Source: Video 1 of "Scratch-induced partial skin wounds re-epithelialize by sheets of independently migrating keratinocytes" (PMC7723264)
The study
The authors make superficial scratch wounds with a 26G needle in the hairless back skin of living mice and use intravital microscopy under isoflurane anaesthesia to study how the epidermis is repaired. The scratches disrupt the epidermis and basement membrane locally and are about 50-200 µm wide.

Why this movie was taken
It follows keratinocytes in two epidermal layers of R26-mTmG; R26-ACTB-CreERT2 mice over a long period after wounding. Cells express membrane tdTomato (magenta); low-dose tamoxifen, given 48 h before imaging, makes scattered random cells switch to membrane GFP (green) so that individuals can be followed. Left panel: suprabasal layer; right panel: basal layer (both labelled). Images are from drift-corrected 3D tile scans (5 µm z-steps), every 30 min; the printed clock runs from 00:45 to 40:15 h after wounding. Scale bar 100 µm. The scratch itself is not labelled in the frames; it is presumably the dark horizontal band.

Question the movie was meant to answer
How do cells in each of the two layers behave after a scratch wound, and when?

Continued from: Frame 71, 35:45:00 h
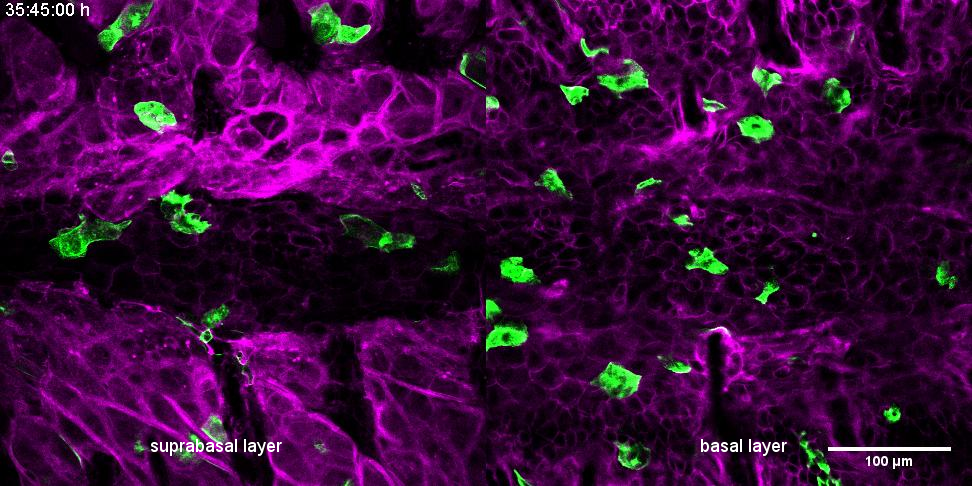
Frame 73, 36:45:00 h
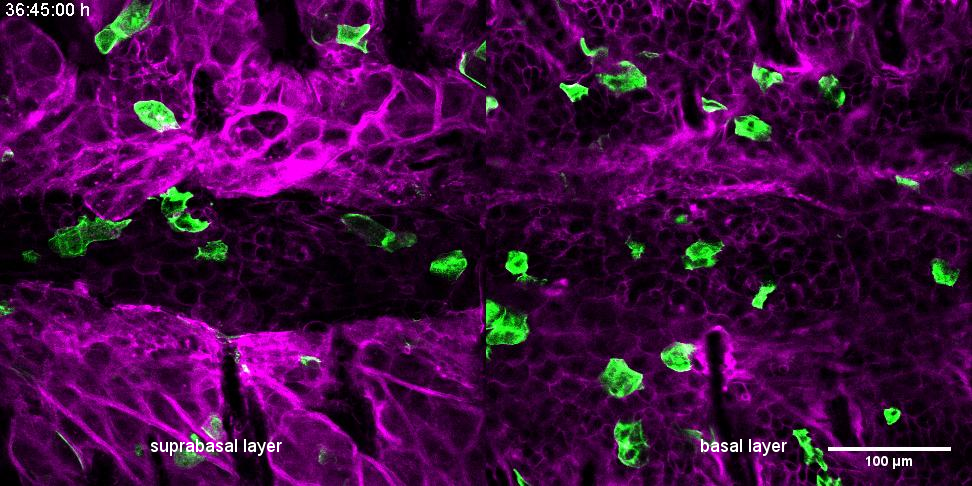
The epidermal cover stays closed, and most of the apparent cell changes are again the tissue moving through the focal plane. At suprabasal depth, one broad GFP cell breaks into pieces and a long profile disappears at 36:15, then both return at 36:45 with nearly their 35:45 outlines. Stable, spread cells seen at varying depth explain this better than rapid retraction and regrowth. The faint wedge there is again a compact polygon, so that cell had only left focus and its compact shape is probably real, which restores some support for my earlier reading.

In the basal cover, the waisted GFP profile gains lobes at 36:15 and loses them by 36:45, so division is still unresolved. One neighbour is short at 36:15 and broad, about 30 µm, at 36:45; it may be repacking, though depth could contribute. GFP cells behind the lower margin move only a few micrometres in this hour, but have come about 13-15 µm closer to the wound since 30:45. Basal cells have thus kept feeding the closed cover at a little over 2 µm/h. The suprabasal margins remain apart, so contraction is not closing the gap.

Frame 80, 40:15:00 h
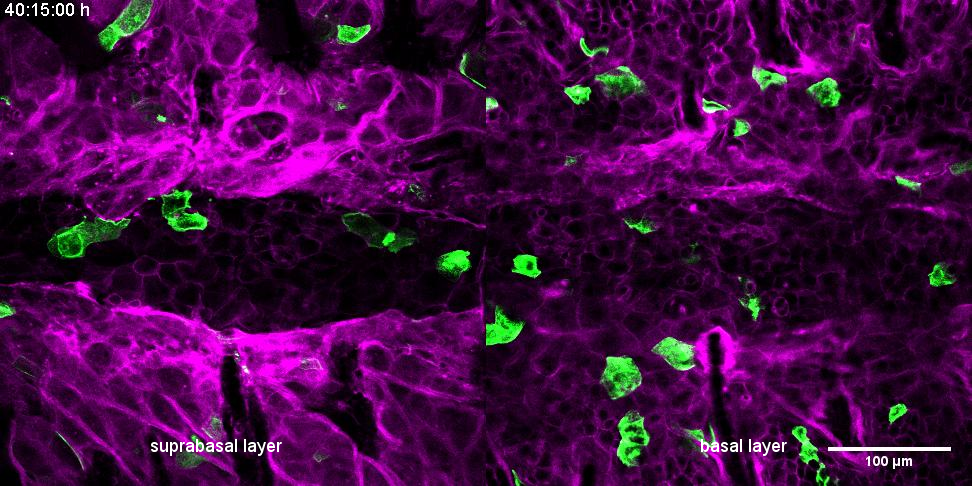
The epidermal cover stays closed to the end of the recording, and the basal sheet behind it has nearly come to rest. Basal GFP cells below the wound move no more than about 3-4 µm between 36:45 and 40:15, against about 8 µm expected at their earlier pace, so the inward creep outlasted closure by several hours before fading. At suprabasal depth, from 38:45, tdTomato traces a clearer mosaic with some polygons 20-25 µm wide, which fits cells enlarging as the cover stratifies, though a shallower slice would look similar. Two spread GFP cells or clusters beside the upper margin hold their positions.

Other cells leave the planes for longer than the earlier flicker. The compact GFP polygon in the cover fades by 37:45, and the established suprabasal GFP keratinocyte above the scratch is only a speck from 38:45; neither returns. Displacement between layers, shedding and local focus changes all remain possible. One basal GFP cell in the cover dwindles gradually, perhaps delaminating upward, but that is unproven.

The suprabasal margins remain apart, so the sequence favours a short basal lag, early migration behind the edge, later crossing of the gap, then local rearrangement.

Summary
Basal keratinocytes renew the epidermis from the basement membrane, and differentiated suprabasal cells form the layers above. At 0:45 h the scratch had cut both layers, leaving a gap of about 80 µm. Basal GFP cells stayed in place for about three hours, then began shifting toward the wound by about 5 h. Between 5:15 and 10:15 h they advanced 10-20 µm from behind the lower margin, with slower or later approach from above, while the gap stayed open. Small rounded bodies, probably leukocytes, collected in the wound bed from 1:45 h and varied in number until the front arrived. The lower basal edge first moved up roughly under the suprabasal edge. Between about 22:45 and 28:45 h cells crossed the gap mainly from the lower side, and one GFP cell advanced about 30 µm in three hours. A mosaic spanned the wound by about 30:45 h. Cells behind it still crept inward at a little over 2 µm/h until about 36:45 h, then nearly stopped. The old suprabasal edges never met, so closure relied on cell movement more than contraction.

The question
The layers behave differently. Basal cells lag for about 3-5 h, migrate toward the wound from both sides, cross the gap at about 23-28 h and slow almost to rest after about 36 h. Established suprabasal cells stay in place throughout, with margins that shift by no more than a few micrometres. Another recording in this study, at 16-24 h, agrees: deeper cells moved about 10 µm or more while the most superficial ones stayed put. Movement of basal cells beneath a stationary suprabasal layer fits best. New GFP and tdTomato cells occupy the gap at suprabasal depth from about 20-25 h. They are probably mostly basal-derived, but suprabasal cells right at the edge may contribute. In mouse tail wounds, labelled suprabasal cells very rarely became basal cells (PMC5339881). Two focal planes, half-hourly sampling and depth shifts leave the origin of individual cells unsettled.

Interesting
1. Basal cells well behind the margin moved many hours before the front crossed the gap, and went on after it closed. Movement may be an active property of the sheet rather than towing by leaders. Confidence is high for the timing, because several cells on both sides move while suprabasal cells do not, and low for the mechanism. Denser labelling, laser cuts to measure tension and local inhibition of leaders would test it.

2. The small bodies thinned at suprabasal depth after about 7-8 h but persisted at basal depth until the epithelium arrived. They may be leukocytes in the wound bed, although debris or loose keratinocytes could look similar. Confidence in identity is low to moderate. Neutrophil and macrophage reporters, then depletion, would test identity and effect on migration.

3. Cells in the closed cover kept changing shape, and a compact ring stayed inside one spread GFP profile over the last hours, possibly overlapping cells in a stratifying cover. Division there was never confirmed; in a Fucci2 recording of this study, S/G2 nuclei were sparse beside the scratch and commoner some hundreds of micrometres away. Confidence is low, because focus changes could mimic shape change. Faster z-stacks, a nuclear reporter and basal-specific lineage tracing would distinguish division, delamination and repacking.

